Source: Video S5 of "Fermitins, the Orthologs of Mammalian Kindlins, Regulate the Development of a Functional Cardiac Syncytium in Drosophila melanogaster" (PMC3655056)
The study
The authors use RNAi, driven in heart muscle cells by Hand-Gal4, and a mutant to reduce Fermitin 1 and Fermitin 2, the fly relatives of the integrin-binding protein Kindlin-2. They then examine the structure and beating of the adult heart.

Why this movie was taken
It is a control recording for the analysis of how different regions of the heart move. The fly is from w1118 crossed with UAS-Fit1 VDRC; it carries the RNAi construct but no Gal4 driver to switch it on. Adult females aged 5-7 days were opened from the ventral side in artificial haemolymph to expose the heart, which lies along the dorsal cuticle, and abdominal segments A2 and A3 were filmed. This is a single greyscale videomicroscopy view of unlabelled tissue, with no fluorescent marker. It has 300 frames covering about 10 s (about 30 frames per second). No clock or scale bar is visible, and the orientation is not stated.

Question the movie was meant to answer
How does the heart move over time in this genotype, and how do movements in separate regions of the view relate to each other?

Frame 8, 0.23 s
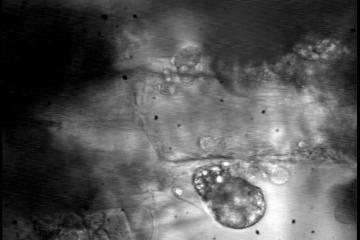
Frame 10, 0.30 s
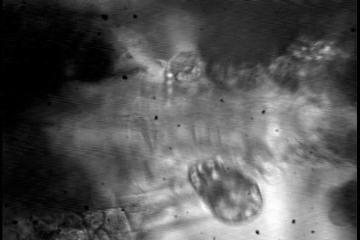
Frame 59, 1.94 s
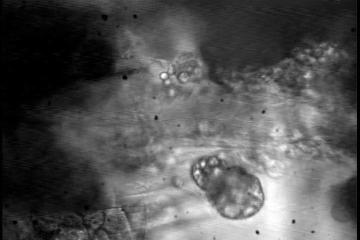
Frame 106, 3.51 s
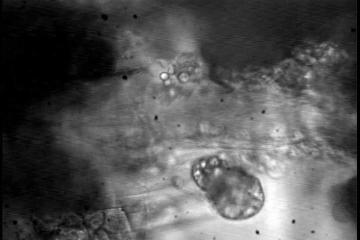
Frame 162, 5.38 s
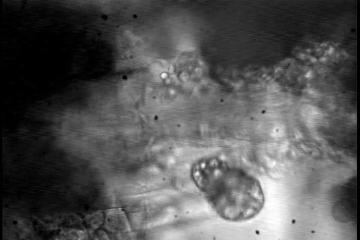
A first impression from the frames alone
The wall shifts along the tube and out of focus just before it contracts, as if briefly distended or lifted. Seen: at 0.23, 1.71, 4.55 and 7.12 s the oblique band, granular pair and opposite granular disc are crisp. At 0.27, 0.57, 3.98 and 6.86 s the tube is still wide, but the band has almost vanished and the pair has dimmed and slid along the tube. The nephrocyte vesicles stay sharp. Note 4 also recorded a very slight outward shift of the wall. The notes describe the lengthwise tug but not this selective loss of focus. Inference: the wall leaves the focal plane before it narrows. A late filling pulse from a neighbouring segment that contracts first could do this, much like an atrial kick, and would pre-stretch the cardiomyocytes. Tension from the ventral longitudinal fibres, or lengthwise motion blur within the exposure, could look similar.

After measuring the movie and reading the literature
Fly heart tube widens just before squeezing
In this one control fly, in roughly the last 30 thousandths of a second before the filmed stretch of heart squeezes, the tube slides lengthwise and widens by about 1.5 per cent; much of the fading that looked like a loss of focus fits motion blur, and what widens the tube is untested.

The cause was not tested: that needs pressure, faster optical sectioning, or a pinched or isolated segment. What follows is motion in a single focal plane.

A fly heart is a tube of muscle whose segments need not contract at the same instant. The reader noticed that, in the last wide frame before each squeeze, marks on the wall slide along the tube and fade. I aligned 31 beats; because a beat is not a whole number of frames, together they sample the event more finely than 30 frames per second.

The movement is real. Just before onset the lower wall slides 1-2 px left and moves about 1.2 px outward, with the pair, band and lobe; the nephrocyte moves less. The upper wall opposite hardly moves across the tube. The tube is wider by +1.37 px on about 82 px at mid-tube in the early bin (13/13) and wider in 28 of 30 beats sampled up to onset; at the right, 30 of 30. Slow drift accounts for about 0.3 px and is also always positive, so the size of the step matters more than its sign.

The loss of focus is only partly supported. If exposure lasts a whole frame, the measured path predicts nearly all the fading of band and nephrocyte near onset, most of the pair's, and about half of the wall's and lobe's. Earlier in the slide the band fades more than predicted, and with a half-frame exposure blur predicts little. Exposure is unknown and the fits did not separate blur from defocus, so a small lift or roll remains possible.

Does it repeat? In S1 the right end widens (+1.46 px, 13/13) while the left end narrows (-1.16 px, 13/13). In S2, the same genotype, the tube simply narrows (0/10 at the right). S9 was too noisy. So it is clear in 2 of 4 control movies.

Two causes fit about equally. Fluid displaced by a neighbour that contracts first fits S1. In S5 part of the left upper wall moves inward early, but the left box as a whole widens at that time (13/13), the widening is one-sided, and tissue outside the tube moves as well. That favours an oblique pull by a neighbouring stretch or attached fibres. Pre-stretch of the muscle, and any pumping benefit, are inference.

Figures 3 and 4 and the text passages read measure rate, diameter and synchrony, not this. The nearest opened case is the pre-pupal aorta, which opens in response to cardiac systole; new is only the small widening of an adult heart stretch before its own squeeze.

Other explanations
(1) Oblique pull by a neighbouring stretch, ventral longitudinal fibres or alary attachments, without a pressure rise: about 0.4, as likely as fluid in S5. For: motion over the lower half of S5 converges to the lower left and includes tissue outside the tube. Against: in S1 the two walls move apart (-0.63 and +0.73 px). Attachments and fibres were not identified in the image. (2) Lengthwise motion blur for the fading: about 0.6 for most of it, conditional on a near whole-frame exposure; it does not explain the outward displacement. (3) Roll or lift out of the focal plane: about 0.2 for the apparent widening; pair, lobe and nephrocyte move with the edge, so not an edge effect alone, but one focal plane cannot exclude roll, and wall and lobe lose more sharpness than blur predicts. (4) Tracking or file artefact: below 0.03; no repeated frames, rest scatter 0.12 px, dust stays put by eye. Shares overlap, because 1 to 3 can act together.

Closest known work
Nearest, opened in passages: PMC6737974: in pre-pupae the aorta opens and fills in response to cardiac systole, and filling is local to the inflow segment. Same kind: a downstream part widened by upstream contraction. Left as new: a small widening of an adult heart stretch just before its own squeeze, in 2 of 4 control movies, cause untested. Also opened in passages: PMC5362267, adult wall velocity and diameter with age, no presystolic widening in the passages; PMC2602980, embryonic heart squeezing and valve order, no pre-stretch in the passages. PMC10744189: keyword read gave no match; abstract on ventral longitudinal muscle. Not opened, abstracts only: PMC2944847 and PMC6121077, mosquito heart contraction that reverses direction.

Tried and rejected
Blur-fit script failed twice on coding errors before; the first wall script stopped part-way, after the wall boxes used here. Rejected: that the nephrocyte stays sharp (0.83 of rest); that defocus is needed for the band and nephrocyte near onset; that the widening is a general feature of control hearts (S2 0/10 at right). Withdrawn: my earlier statement that contraction clearly arrives from the left in S5, since the left box widens in 13/13 frames; it also saturates the search range after onset. S9 was too scattered to count. No pixel scale was assumed. Ten literature searches covered open-access titles and abstracts only.

